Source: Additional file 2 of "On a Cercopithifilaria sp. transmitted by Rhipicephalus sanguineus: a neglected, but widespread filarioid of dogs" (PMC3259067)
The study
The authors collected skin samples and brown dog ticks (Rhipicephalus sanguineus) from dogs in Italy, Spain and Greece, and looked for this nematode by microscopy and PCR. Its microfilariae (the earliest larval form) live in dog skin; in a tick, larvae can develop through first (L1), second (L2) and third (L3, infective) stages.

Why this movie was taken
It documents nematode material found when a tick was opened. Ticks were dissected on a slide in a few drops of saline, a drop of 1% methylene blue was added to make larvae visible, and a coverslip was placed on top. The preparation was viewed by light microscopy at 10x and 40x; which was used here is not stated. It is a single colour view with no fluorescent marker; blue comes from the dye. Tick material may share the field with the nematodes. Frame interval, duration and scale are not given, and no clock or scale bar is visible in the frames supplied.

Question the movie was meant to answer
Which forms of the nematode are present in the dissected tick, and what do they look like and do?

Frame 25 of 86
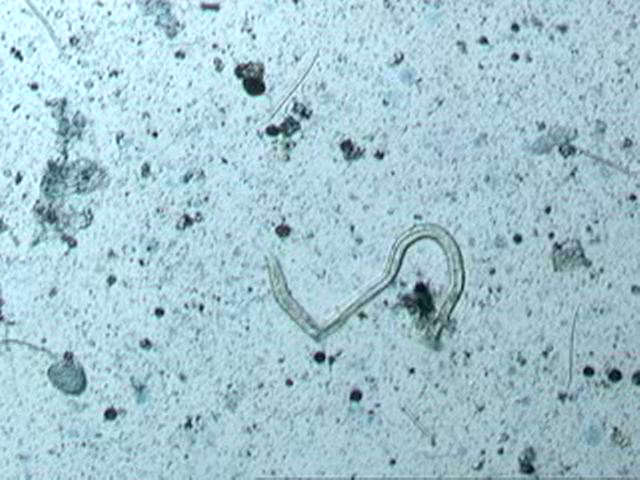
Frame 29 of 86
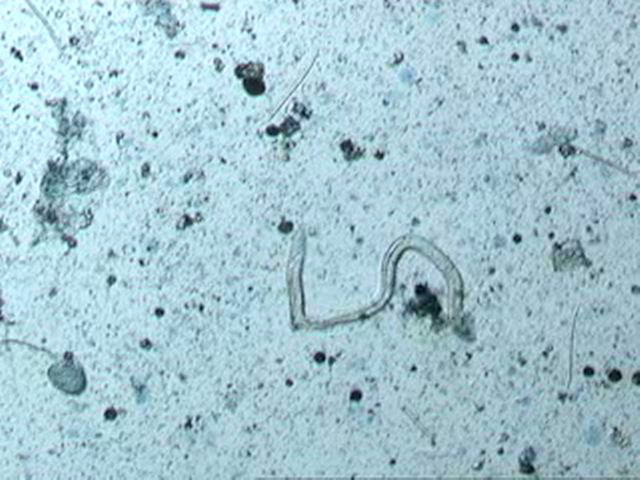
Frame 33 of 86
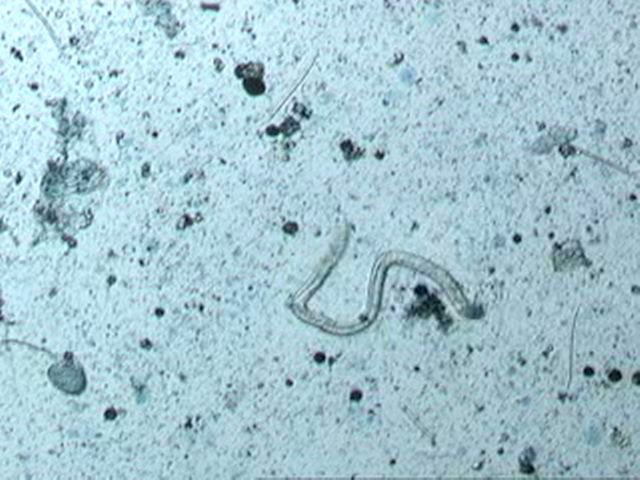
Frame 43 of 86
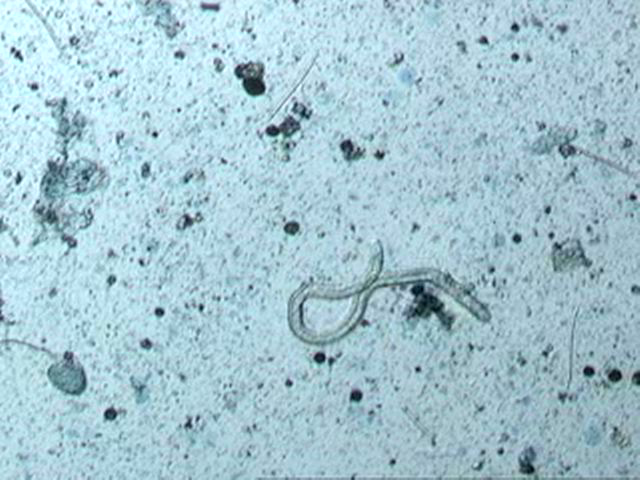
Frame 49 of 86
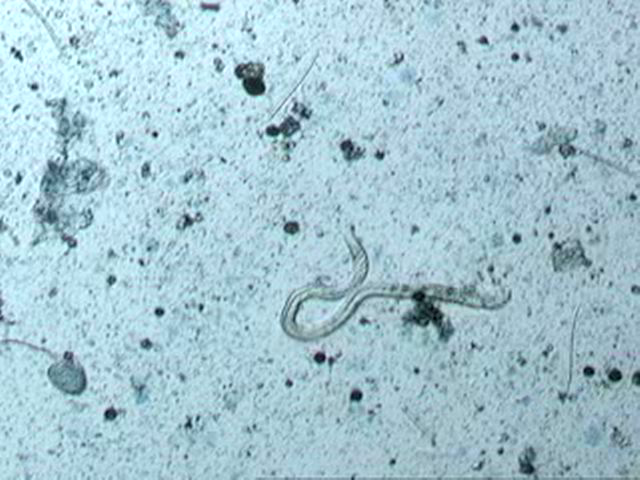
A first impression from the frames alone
Ragged material stays at two fixed places near opposite ends, as loose cast cuticle might. The frames show a ragged collar behind the blunt end and smaller projections near the former knot. Both travel with the worm while nearby granules, sphere and clump stay behind. Published descriptions of C. bainae L2 report first-moult cuticle retained at both ends. Inference: this may be a larva in or just after a moult, which would help stage it without a scale bar. Snagged tick tissue or dissection damage would also fit, and the inner position (a quarter of the way along) is rather far from the tip for a simple tail cap.

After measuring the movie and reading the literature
Ragged bits fixed to a tick-borne worm larva
One young parasitic worm from a dog tick carries two ragged spurs that stay at fixed places on its body as it moves; they may be shreds of its first cast skin, a known feature of this stage, but a lasting kink at one spur means injury or stuck tick tissue cannot be ruled out.

What could not be settled comes first: nothing in these frames identifies the material, and the one direct test open to us, a second outline running from each spur to the body tip, came out negative at this resolution.

What is seen is sound. A filarial larva flexes among tick debris, and two ragged patches move with it while the field stays still to 0.1 px. After straightening the body, the inner spur was found on the same side in 26 of 26 tracked frames (61-86), about a quarter of the length from the fine tip. The collar lies on the opposite side at 0.90-0.93 of the length in 5 of 5 hand-traced frames, one of them weak. Both are present from frame 1. They look mainly one-sided rather than ring-like. This is one worm; the only other movie shows a microfilaria with nothing travelling on it.

The stage is not in doubt. The caption names second-stage larvae with microfilariae in the field. Two threads used as 187 um rulers give about 0.9 mm (inference), near the published 0.8 mm mean.

The cause is inferred. Retained first-moult cuticle is a published feature of this stage in C. bainae, at both ends. The source paper's own second-stage larva has an unlabelled spur on its outline, and the averaged straightened frames show a second line leading from the tail side into the inner spur. Against this, the inner spur is some 230 um from the tail, too far for a simple cap, and the second line lies inside a bend; similar doubled lines occur elsewhere on the body.

The first reader missed a kink. At the inner spur the body bends the same way in 26 of 26 tracked frames, and by eye in frames 23-31 with the spur on the outer corner. The tail looks much wider than its neighbour in some poses (poorly measured) and nearly equal in others. A fixed sleeve would not do that; a buckled or twisted body wall could. Injury is a serious rival, though the collar is not a fixed kink. Sticky tick tissue is another; debris touches the larva in Fig 2B.

I put torn cuticle at about 40%, injury 33%, tissue 25%. If it is cuticle, it is a known feature of this stage; only its live behaviour and the inner position are new. Interference contrast on washed larvae would decide.

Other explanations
1. Local injury or buckled body wall from dissection or coverslip pressure, with a frayed spur (about 33%). FOR: same-direction kink at the inner spur in 26 of 26 tracked frames, and the early knot; flattening or twist at a buckle would explain the pose-dependent width. AGAINST: no leaking contents seen, the larva moves actively, and the collar is not a fixed kink, so injury at one site does not explain both.
2. Adhering tick tissue (about 25%). FOR: the slide is full of debris, a clump touches the worm, and purple debris touches the L2 in Fig 2B; patches are ragged and one-sided. AGAINST: clump, granules and sphere do not travel with the worm, while the two patches stay on it as it rubs past the clump.
3. Compression, focus or drift artefact (about 2%). AGAINST: same body position in 26 of 26 frames and stable field.
Mixed causes (cast cuticle trapping debris or constricting the body) are not separated by these frames.

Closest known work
Nearest opened: PMC10601261 (review of Cercopithifilaria of dogs): C. bainae L2 mean 798 x 26 um, characterised by first-moult exuvium at anterior and posterior ends. Same species group and stage. What is left as new is only descriptive: live behaviour of two patches, one a quarter of the way along, and a lasting kink there. Its primary source appears to be Brianti et al. 2012 Vet Parasitol (reference seen), not available here and not read.
PMC3259067 (source, opened): names the stage; Fig 2B spur unremarked.
PMC2645382 (opened; Setaria tundra in mosquitoes): L2 lose the tail at the first moult; no retained fragments in the passages read.
PMC3655055, PMC3718534, PMC3862540, PMC7183667: opened and searched for moult or exuvium terms, nothing relevant found.

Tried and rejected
Automatic collar tracking in all frames: lost at the moving blunt end and clump, not used. Automatic inner-spur choice by maximum darkness in a fixed window jumped to debris in frames 58-65 and 83-86; replaced by continuity tracking. First tracing script crashed, repeated in a check. Width ratio in frames 23-30: about 2.0-2.4 in five frames, but 2.9, 3.9 and 8.2 in frames 28, 23 and 27 because the narrow side was poorly centred; a visual lead only. Constant sleeve width: looked for and not found. Double outline as specific proof of a sleeve: rejected, since doubled lines occur elsewhere along the body. Start at frame 22: rejected. Side-darkness peaks also occur at debris, the clump and self-crossings, so a single-frame peak is not evidence by itself. Searches for retained first-moult cuticle in other filarioids returned mostly unrelated papers.

